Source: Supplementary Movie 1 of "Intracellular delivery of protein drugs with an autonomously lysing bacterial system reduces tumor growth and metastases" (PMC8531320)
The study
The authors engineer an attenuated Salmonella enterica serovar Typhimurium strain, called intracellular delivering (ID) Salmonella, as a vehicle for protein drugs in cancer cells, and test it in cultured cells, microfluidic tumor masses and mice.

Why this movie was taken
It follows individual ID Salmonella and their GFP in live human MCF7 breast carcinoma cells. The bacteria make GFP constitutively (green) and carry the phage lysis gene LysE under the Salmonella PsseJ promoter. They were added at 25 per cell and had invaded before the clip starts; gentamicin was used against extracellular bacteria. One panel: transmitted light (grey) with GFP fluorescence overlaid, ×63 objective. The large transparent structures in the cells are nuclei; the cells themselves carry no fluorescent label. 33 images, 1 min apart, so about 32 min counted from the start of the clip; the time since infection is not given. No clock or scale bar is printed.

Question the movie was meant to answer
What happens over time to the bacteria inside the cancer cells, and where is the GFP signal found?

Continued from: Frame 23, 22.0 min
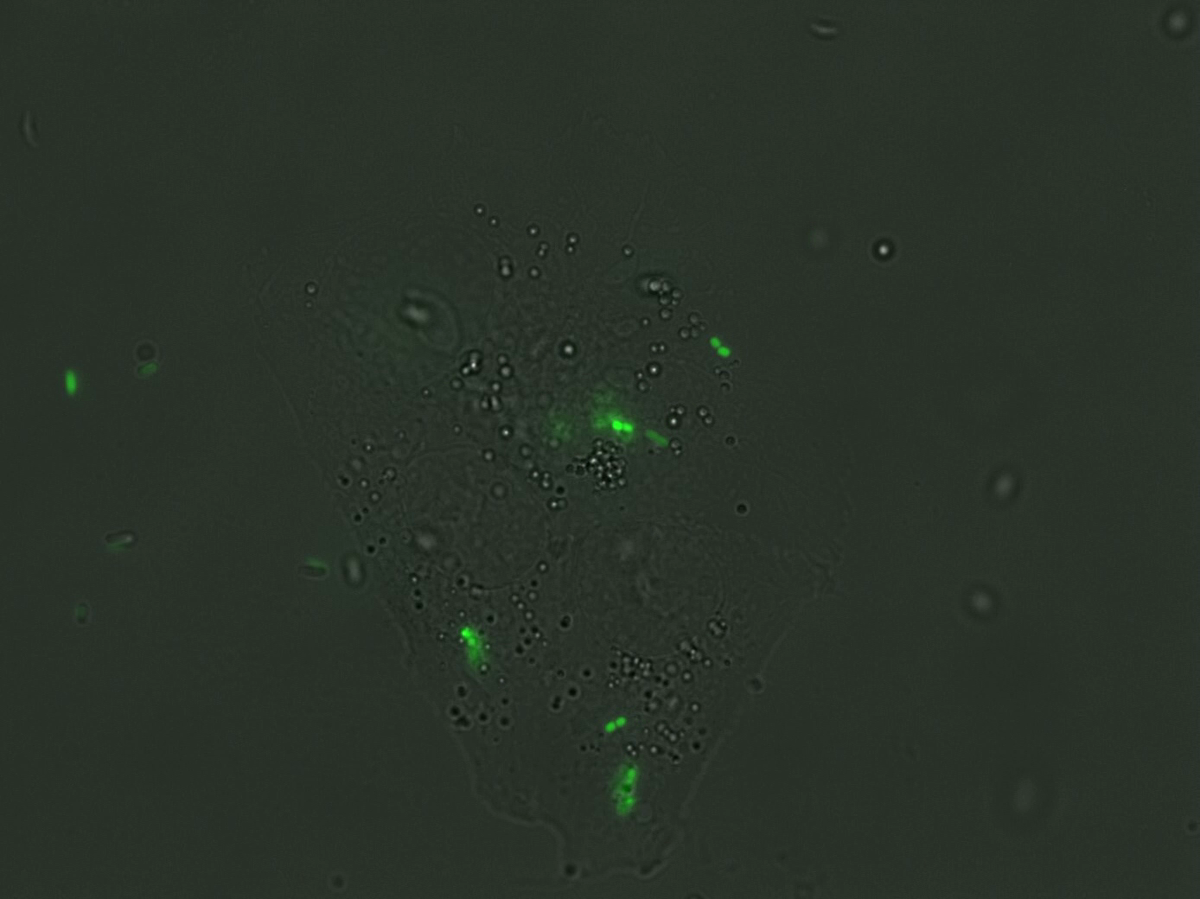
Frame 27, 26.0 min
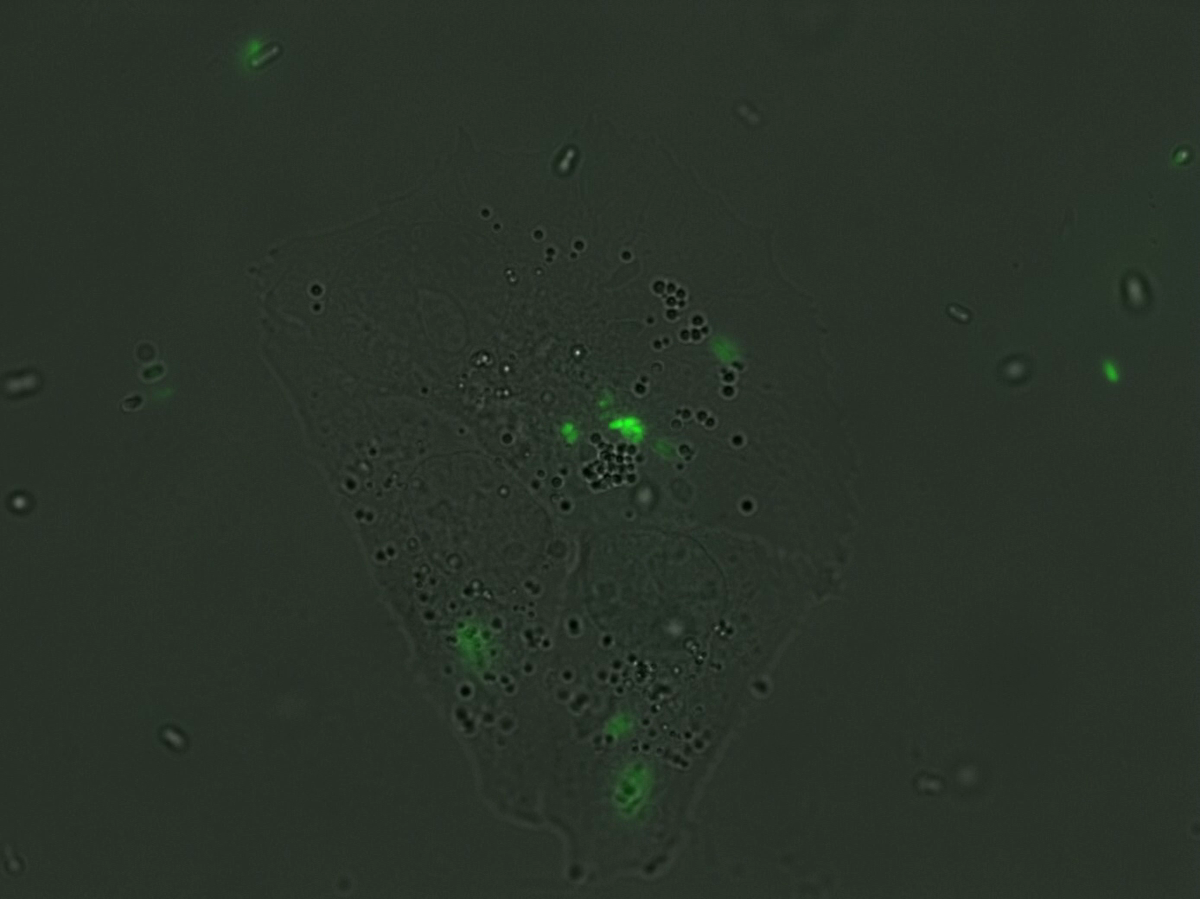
The intracellular bacteria mostly reveal their depth in the host here, rather than lysing. Between 22 and 26 min the upper pair, the chain beside the nucleus, the lower cluster and the pair above it all soften, while granules throughout the cells turn dark and the host margins sharpen. The chain and the cluster lose more than half their peak brightness but keep over 90% of their summed GFP, as blurring without loss would do. A rod resting on the substrate outside the cells blurs and turns dark in the same minutes, although it is in no vacuole to switch on PsseJ. The focal plane has therefore moved. Release into a vacuole or the nearby cytosol would also preserve the local sum, so it cannot be excluded beneath the blur.

The central bacteria do the opposite: the haze beside the core condenses into a small two-lobed body, and the core becomes a compact group. Much of the haze I thought might be locally held GFP was therefore probably bacteria at another height.

A faint glow over the lower nucleus at 26 min surrounds a blurred passing body. Outside, GFP displaced from a rod probably reflects movement between exposures, not leakage. The host stays spread with intact nuclei.

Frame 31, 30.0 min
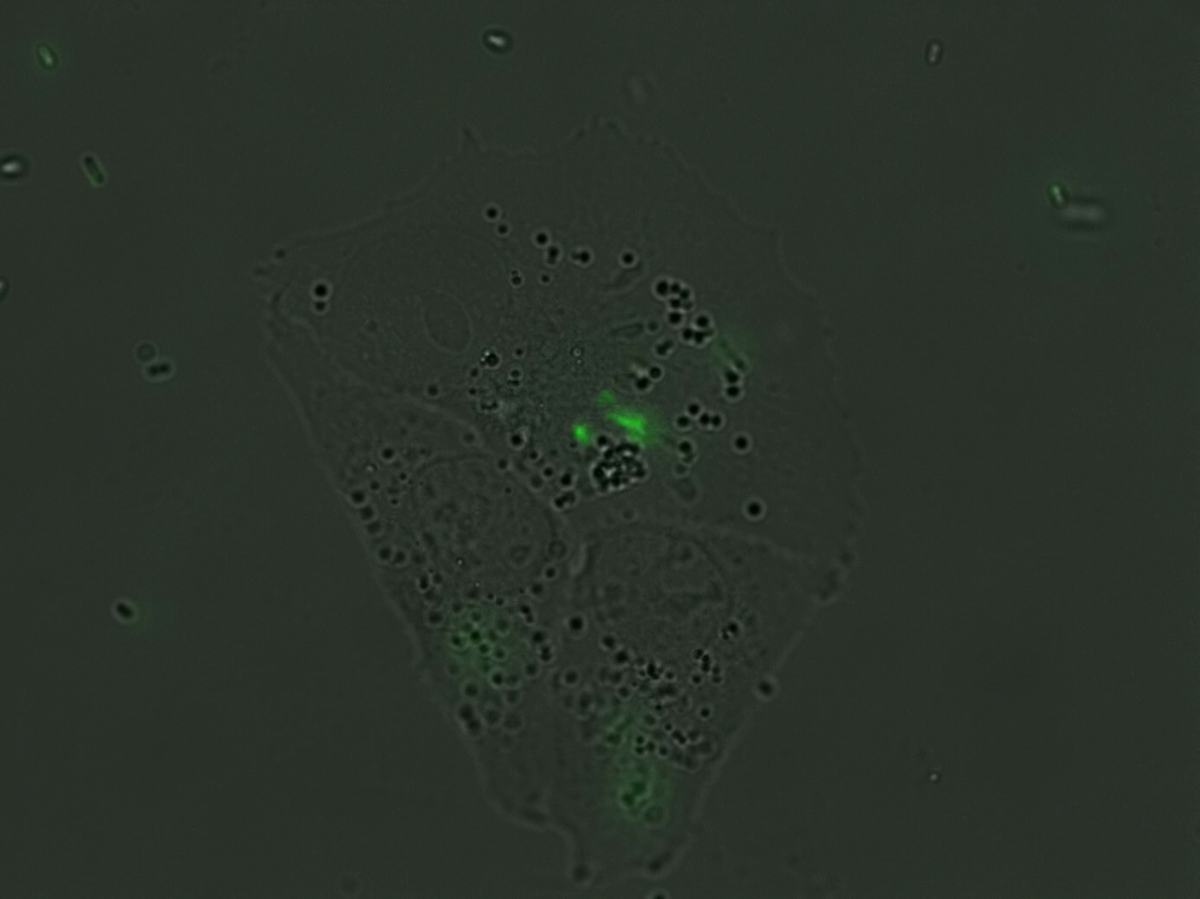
The bacteria in the two lower MCF7 cells now show the widest GFP spread so far, but its course fits defocus better than bursting. Between 26 and 30 min the chain beside the nucleus, the lower cluster and the pair above it dim and broaden into local halos among the granules, and the last two almost merge. The upper pair thins to a faint streak, and the rod resting outside all the cells fades and grows darker alongside them. Bacteria in different hosts, and one in no host, would hardly lyse in step, so the focal plane is probably still moving away from them. Most of the summed GFP of the chain and the lower group stays within their halos. Slow release into vacuoles or the nearby cytosol could be hidden there, but no rise is detected in the lower nucleus or in cytoplasm away from the bacteria, so GFP does not fill either cell.

The central bacteria stay bright and keep most of their GFP, although their core smears and the two-lobed body beside it looks single by 30 min. The host cells remain spread, with intact nuclei, so any lysis has not visibly harmed them.

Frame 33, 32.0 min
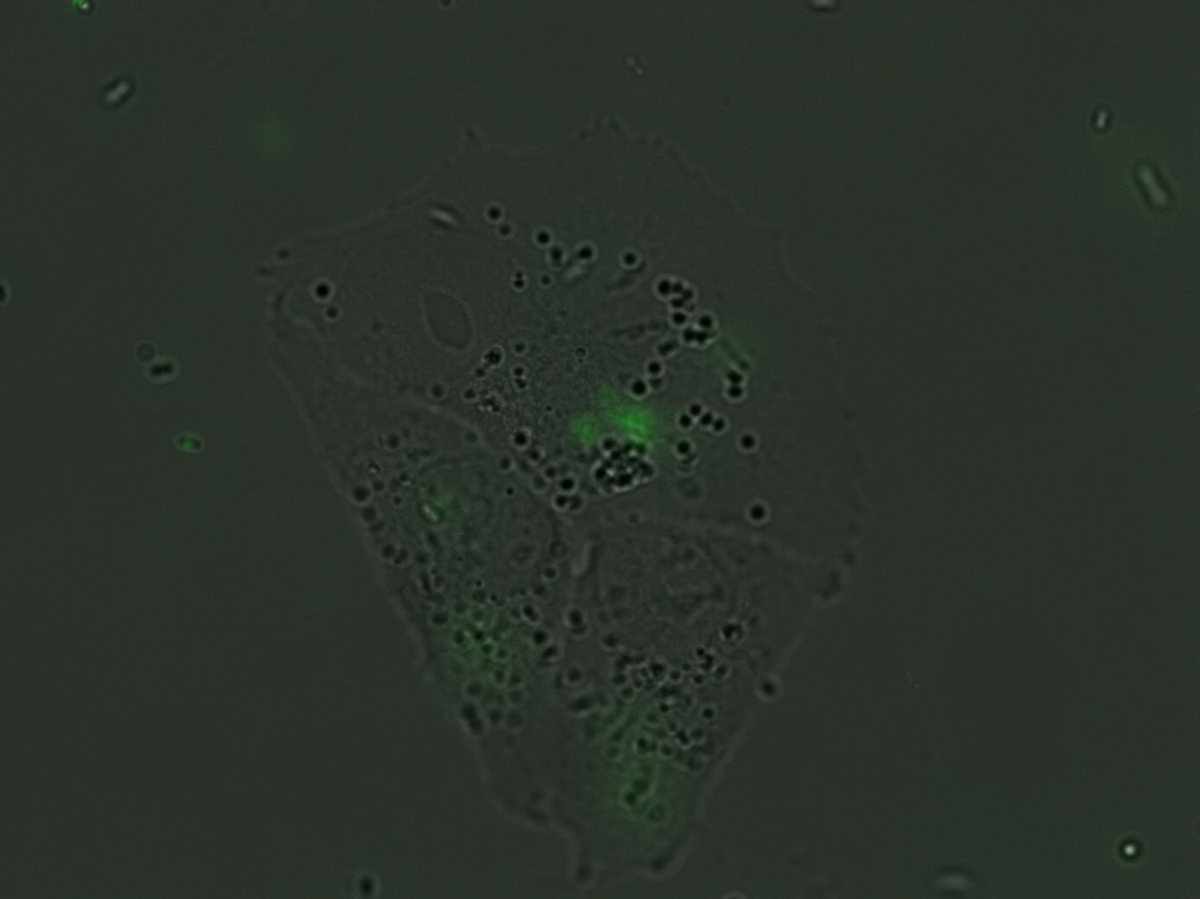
The central bacteria now lose their sharp outlines too: their bright core and the body beside it soften at 31 min and become two cloudy GFP patches by 32 min. Their peak brightness falls by nearly half while their summed GFP falls by less than a tenth, so the protein has mostly been spread out in the image rather than lost. They follow the course the other groups took some minutes earlier, which suggests that the moving focal plane is now leaving them as well. In the lower cell, GFP around the cluster spreads more widely through the nearby cytoplasm, reaching toward the margin, while the chain beside the nucleus remains a halo. LysE lysis followed by local release could look like this, but both halos are still brightest near the bacteria's former positions, and GFP does not detectably rise in the lower nucleus or in cytoplasm far from them.

The GFP newly seen over the left nucleus accompanies a refractile body at 31 min and a small rod at 32 min, so it is probably a bacterium above the cell, not GFP entering the nucleus.

The clip ends with mostly diffuse-looking intracellular GFP. This is compatible with delivery but does not show it, in hosts that remain spread with intact nuclei.

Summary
Invading Salmonella normally live in a vacuole, where SPI-2 promoters such as PsseJ switch on. Here PsseJ drives LysE, which should burst bacteria and release their constitutive GFP. At 0 min, GFP in the MCF7 cells is mostly in discrete bodies: a chain of four, a lower cluster of about seven or eight, and small pairs, with hazier rods in the centre. Several groups, and a rod resting outside, soften by 4 min without losing summed GFP. The central GFP re-forms into countable bodies at 20–22 min, so its early haze was probably not lysis. From 20 min blur arrives group by group: first the chain, then the lower cluster, then both pairs from 23–24 min, and last the central bacteria at 30–32 min. Granules meanwhile turn from bright to dark throughout the cells, and the outside rod blurs and darkens too, so the focal plane moved. By 32 min intracellular GFP looks diffuse and reaches toward the margin of the lower cell. Hosts stay spread, with intact nuclei.

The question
Partly. GFP is first confined mainly to intracellular bacteria (0–20 min) and ends as cloudy patches around their former positions, widest in the lower cell at 30–32 min. Lysis followed by release into host cytoplasm would produce that sequence, and related work reports that ID Salmonella release GFP in 4T1 cancer cells while a strain without PsseJ-LysE does not (PMC10585021). Defocus explains most of the change here: peak brightness falls many-fold, while most of the summed GFP stays within the local halos. No single bacterium is clearly seen to burst, and no lasting rise is detected in the lower nucleus or in cytoplasm far from bacteria; brief glows at 16, 20 and 26 min surround passing bodies. Local release, or weak release diluted through the cell, could still be hidden. No vacuole membrane is visible, so GFP in cytosol cannot be separated from GFP held in vacuoles. A stack of focal planes with a non-lysing strain would decide.

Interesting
1. Bacteria sit in compact groups whose number does not obviously rise. They may have divided within shared vacuoles before LysE slowed growth. Moderately sure of the grouping, unsure of its origin. Test: mix two differently labelled strains, mark vacuoles with LAMP1, and compare growth with a strain lacking LysE.

2. GFP differs greatly between bacteria: many extracellular rods are dim, while a few are as bright as the intracellular groups. This could reflect plasmid loss, physiology or gentamicin damage, and would make the protein dose per host cell uneven. Fairly sure of the variation, though focus adds to it. Test: flow cytometry with a viability dye and plasmid counts.

3. Refractile granules, perhaps lipid droplets, lie around several bacterial groups. Infection may recruit them, or both may simply share crowded perinuclear cytoplasm. Low confidence. Test: stain neutral lipid and lysosomes, then compare uninfected cells and three-dimensional distances to bacteria.

